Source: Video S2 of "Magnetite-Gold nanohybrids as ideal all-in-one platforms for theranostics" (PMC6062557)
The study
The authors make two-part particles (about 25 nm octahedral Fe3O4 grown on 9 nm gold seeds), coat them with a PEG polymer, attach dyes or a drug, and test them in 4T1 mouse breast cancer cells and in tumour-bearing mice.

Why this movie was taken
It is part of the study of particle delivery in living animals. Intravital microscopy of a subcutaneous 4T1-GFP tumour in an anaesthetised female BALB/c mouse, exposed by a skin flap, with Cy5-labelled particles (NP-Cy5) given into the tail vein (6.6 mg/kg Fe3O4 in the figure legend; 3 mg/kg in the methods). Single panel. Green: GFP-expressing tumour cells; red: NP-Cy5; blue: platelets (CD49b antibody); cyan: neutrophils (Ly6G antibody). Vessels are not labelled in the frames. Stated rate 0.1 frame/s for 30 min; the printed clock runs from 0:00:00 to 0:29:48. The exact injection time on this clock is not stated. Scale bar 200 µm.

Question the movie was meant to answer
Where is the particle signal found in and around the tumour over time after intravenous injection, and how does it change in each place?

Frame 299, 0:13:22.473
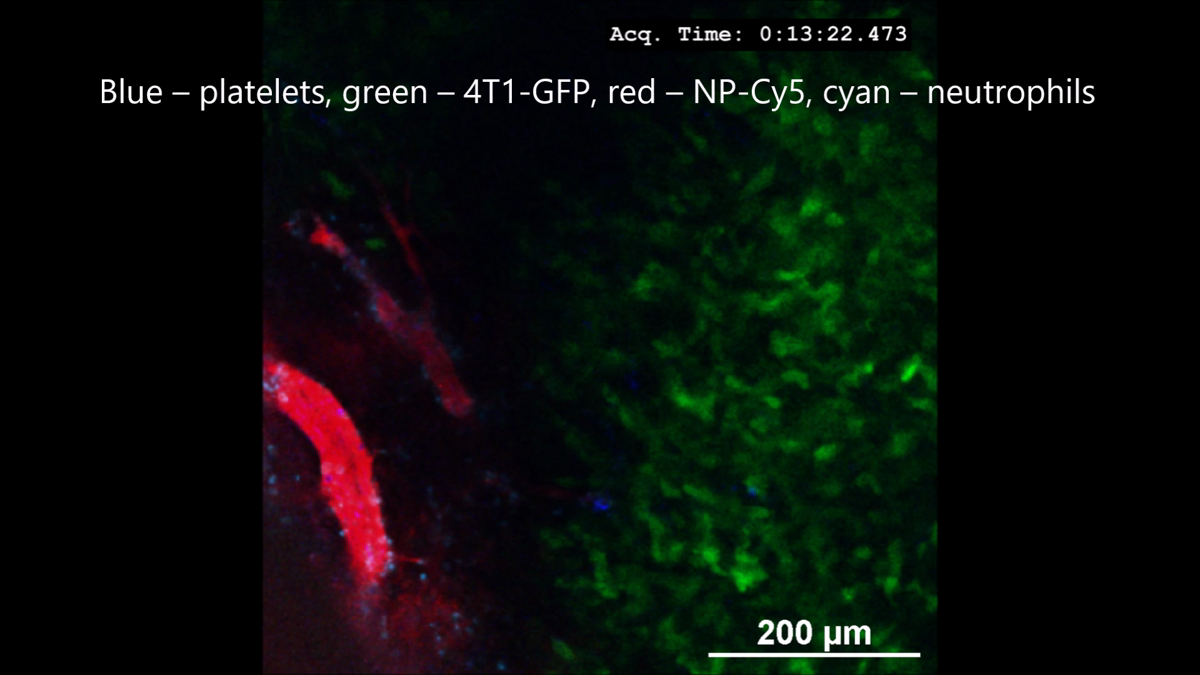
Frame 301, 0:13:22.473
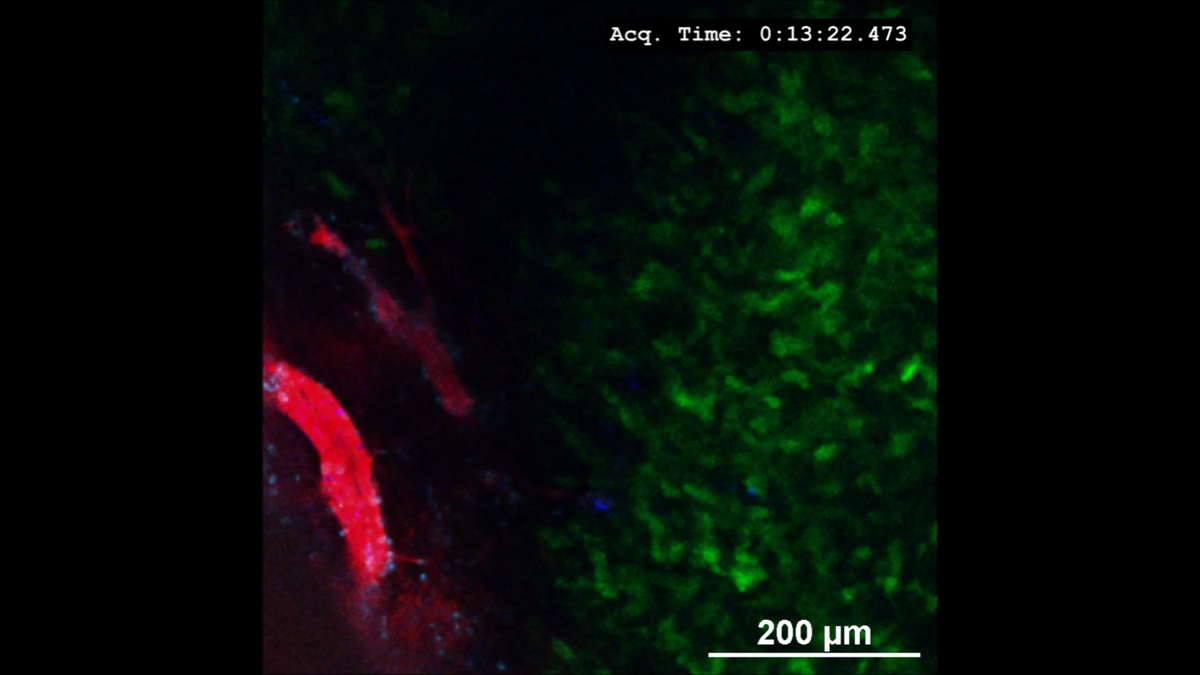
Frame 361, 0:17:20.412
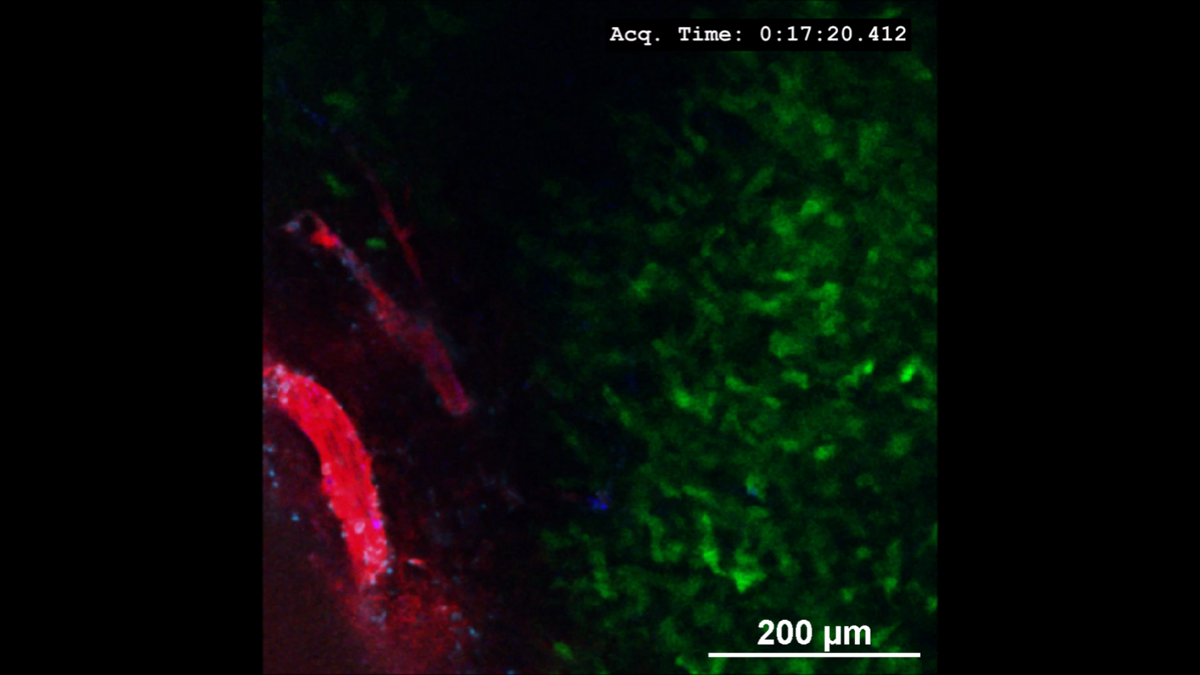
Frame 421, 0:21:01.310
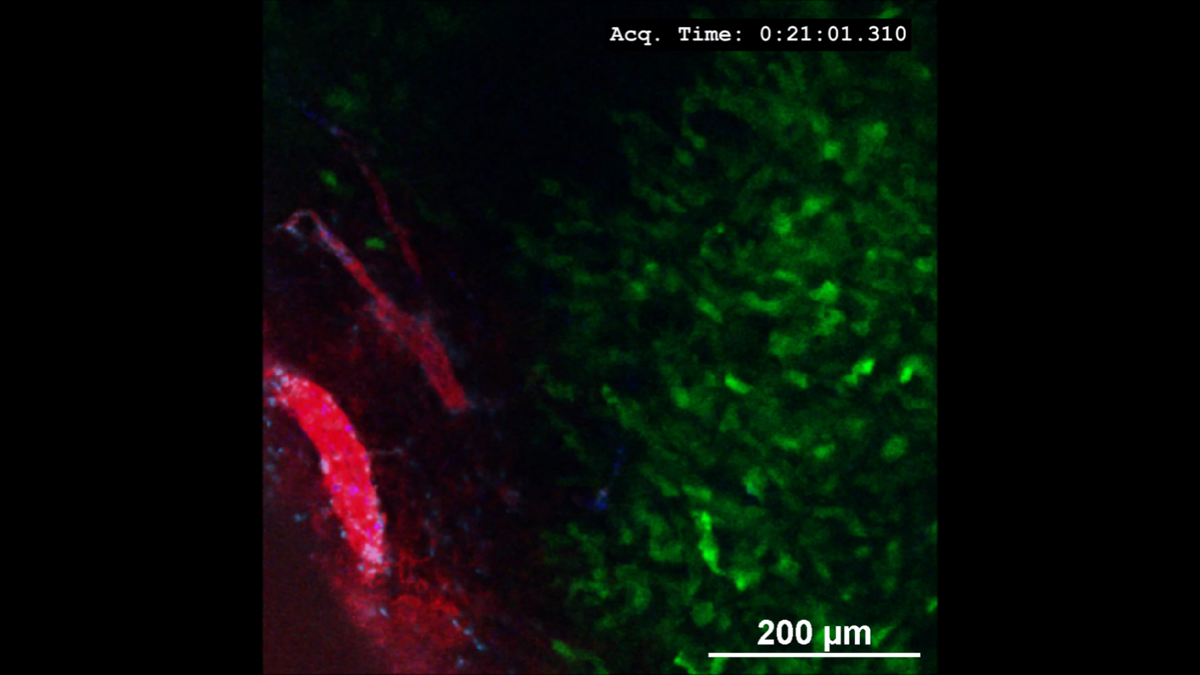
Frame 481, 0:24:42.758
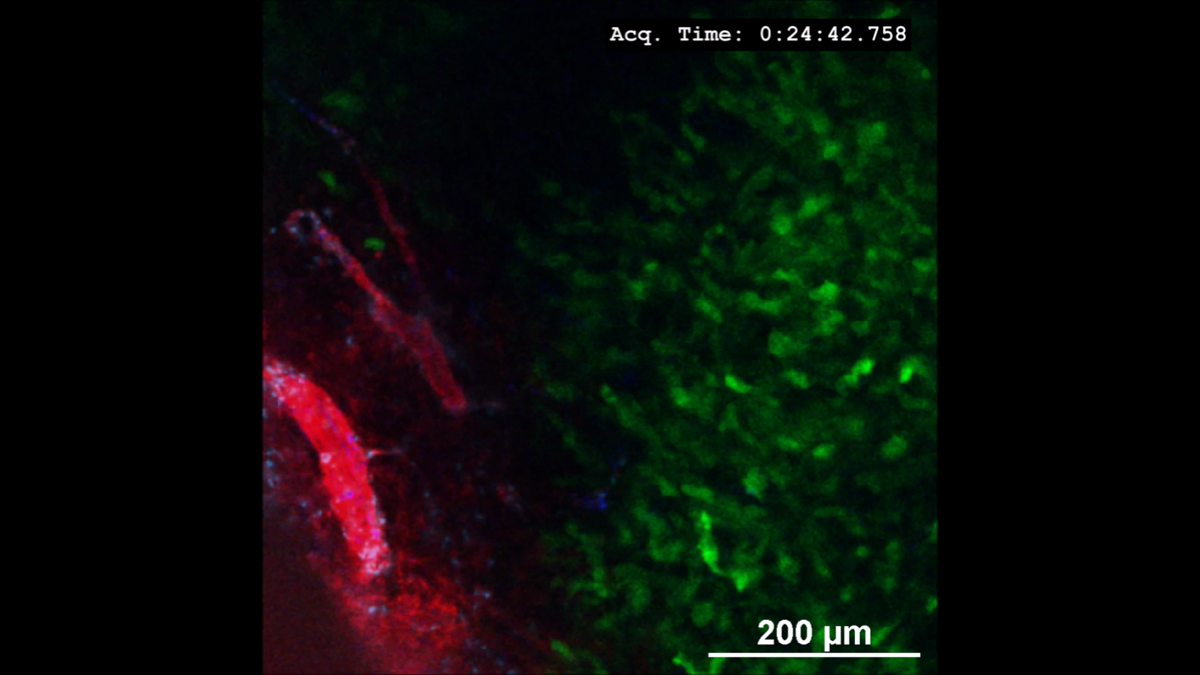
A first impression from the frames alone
Compact NP-Cy5 signal leaves the vessel in front, with Ly6G at its rear. Seen: from about 15:20 to 20:30 a compact NP-Cy5 signal with Ly6G behind it separates from the wall and moves outward at roughly 6 µm/min, then bends and disappears. Calculation: one 17 s clock step at this speed is about 1.7 µm, so a delay between channels cannot easily produce a separation of about a cell length. Inference: either a polarised neutrophil carries particles at its front while antibody-bound Ly6G collects at the rear, or a Ly6G-negative phagocyte is followed by a neutrophil. Earlier cells on this side path and on the tumour-facing thread carried little NP-Cy5, so loading may need time in particle-rich blood.

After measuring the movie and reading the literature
Particle signal leads neutrophil signal in two events
In one mouse tumour movie, two of four neutrophil-marker spots followed along tiny side branches had bright injected-particle signal just in front of them, but the pictures cannot tell particles inside one cell from two cells in line or from plasma pushed by a cell.

Cause is untested here: this file has no cytosolic neutrophil reporter, monocyte marker, inert plasma tracer or unsaturated Cy5. What is seen is an order of signals in 2 of 4 tracks from one vessel in one mouse, picked by eye.

The reported event is real. At the lower end of the large vessel a compact NP-Cy5 body separates from the wall around frame 336, moves outward at 6.25 µm/min with a Ly6G spot behind it at 6.42 µm/min, bends upward and fades by about frame 413. The gap is 3-5 µm for most of the track, less than the cell length claimed. Timing delay, drift and fixed colour shift do not explain it: the offset turns with the path, persists while the pair nearly stalls, and drift is below half a pixel.

A second branch shows the same order from about frame 458, but there the gap grows to 15 µm. Two other tracks go against a general rule: one Ly6G cell had red behind it and little ahead, and an early one had red on or just behind it.

The side path shows red within seconds of the bolus, so it is probably a plasma-bearing branch, and crossing a vessel wall is not shown. One polarised neutrophil, particles in front and labelled Ly6G at the rear, is narrowly first (about 38%): the joint length suits one cell, the body stays compact with a roughly steady total, and faint Ly6G signal covers it. Against this, peaks touch the display ceiling, front Ly6G is near bleed-through in the second event, and S3 neutrophil spots show little Cy5. A plasma slug pushed by the cell is nearly as likely (about 35%), because the saturated lumen hides whether the body is more concentrated than plasma. A Ly6G-negative phagocyte followed by a neutrophil is about 22%. 'Loading needs time' is not supported.

Videos S3 and S4 show no equivalent event on sampled frames, a weak test. The source passages read do not describe neutrophil carriage; Fig. 6a and Fig. S11a, the figures tied to this movie, do not resolve it.

The general phenomenon is known: PMC10674452 reports neutrophils, and monocytes, carrying magnetite-Cy5 particles out of 4T1 tumour vessels. Left as new is only the time-resolved front-rear order, and that paper's Figs. S7/S8, not viewed, might already show it.

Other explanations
1. Plasma slug pushed or trapped ahead of a neutrophil in a narrow, partly blocked branch: about 35%, nearly equal. For: both bodies start at the mouth of the particle-filled vessel; the branch carries plasma; an earlier Ly6G cell had a red column behind it; in the second event the red front lengthens with near-bleed-through green. The lumen is saturated (display R about 218-224; S11a plateau near 4,000, probably a 12-bit ceiling), so brightness cannot separate plasma from concentrated cargo. Against: the main body stays compact over ~20 µm, not expected in an open branch; a blockage ahead was not seen or excluded.
2. Ly6G-negative phagocyte followed by a neutrophil: about 22%. For: fits the growing gap of the second event; monocytes carrying such particles are reported (PMC10674452). Against: steady 3-5 µm spacing and matched speed in the main event.
3. Channel delay, drift, colour misregistration or compression as the whole cause: about 5% or less.

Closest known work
Nearest: PMC10674452 (opened). Same 4T1 model, overlapping author (Naumenko), magnetite MNPs-Cy5. Reports neutrophils capturing MNPs-Cy5 in blood and extravasating with them (Fig. S7 legend: CD11b+Ly6G+ neutrophil outside the vessel with an NP conglomerate, 1 h), and monocytes with MNPs crossing the wall (Fig. S8). Differs: HSA-coated particles, 1 h. What is left as new is only the time-resolved front/rear order in 2 of 4 tracks, which I did not find in the passages read; Figs. S7/S8 were not viewed, so they may already show it. It also describes liposomes following an extravasating neutrophil, the opposite order.
PMC9820361 (opened): 4T1, HSA-maghemite; leakage peaks coincide with Ly6G neutrophils; area profiles, not single-cell order.
PMC10431918 (opened): CD31 and closed beta2-integrin at the uropod of migrating neutrophils; passages read do not show Ly6G at the rear.
PMC2671458 (abstract start only): flotillins and PSGL-1 at the neutrophil uropod; precedent for rear clustering, not Ly6G.
PMC11505478 (abstract start only): isolated neutrophils take up liposomes, PLGA and magnetite.
The 2019 ACS Nano neutrophil-liposome paper is cited in these but was not read.

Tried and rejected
An automatic survey of extravascular Ly6G spots gave 5-17% above the red threshold per period, without a rise over time; spill from the vessel edge makes it unusable as a loading rate, but it gives no support to progressive loading. A first red-in-neutrophil measure in S3/S4 counted title text and is invalid; in the repeat S3 values are low, which goes against general uptake there, and high S4 values cluster mostly at one site near the bright aggregate. The Cy5-Ly6G registration correlation was uninformative. A bleed-through table stopped partway. 'Loading needs time' is not supported: a Ly6G cell at frames 148-166, 2-3 min after arrival, already has red at its position, though plasma filling is an equal reading, and only one later cell (273-327) lacked a bright front.

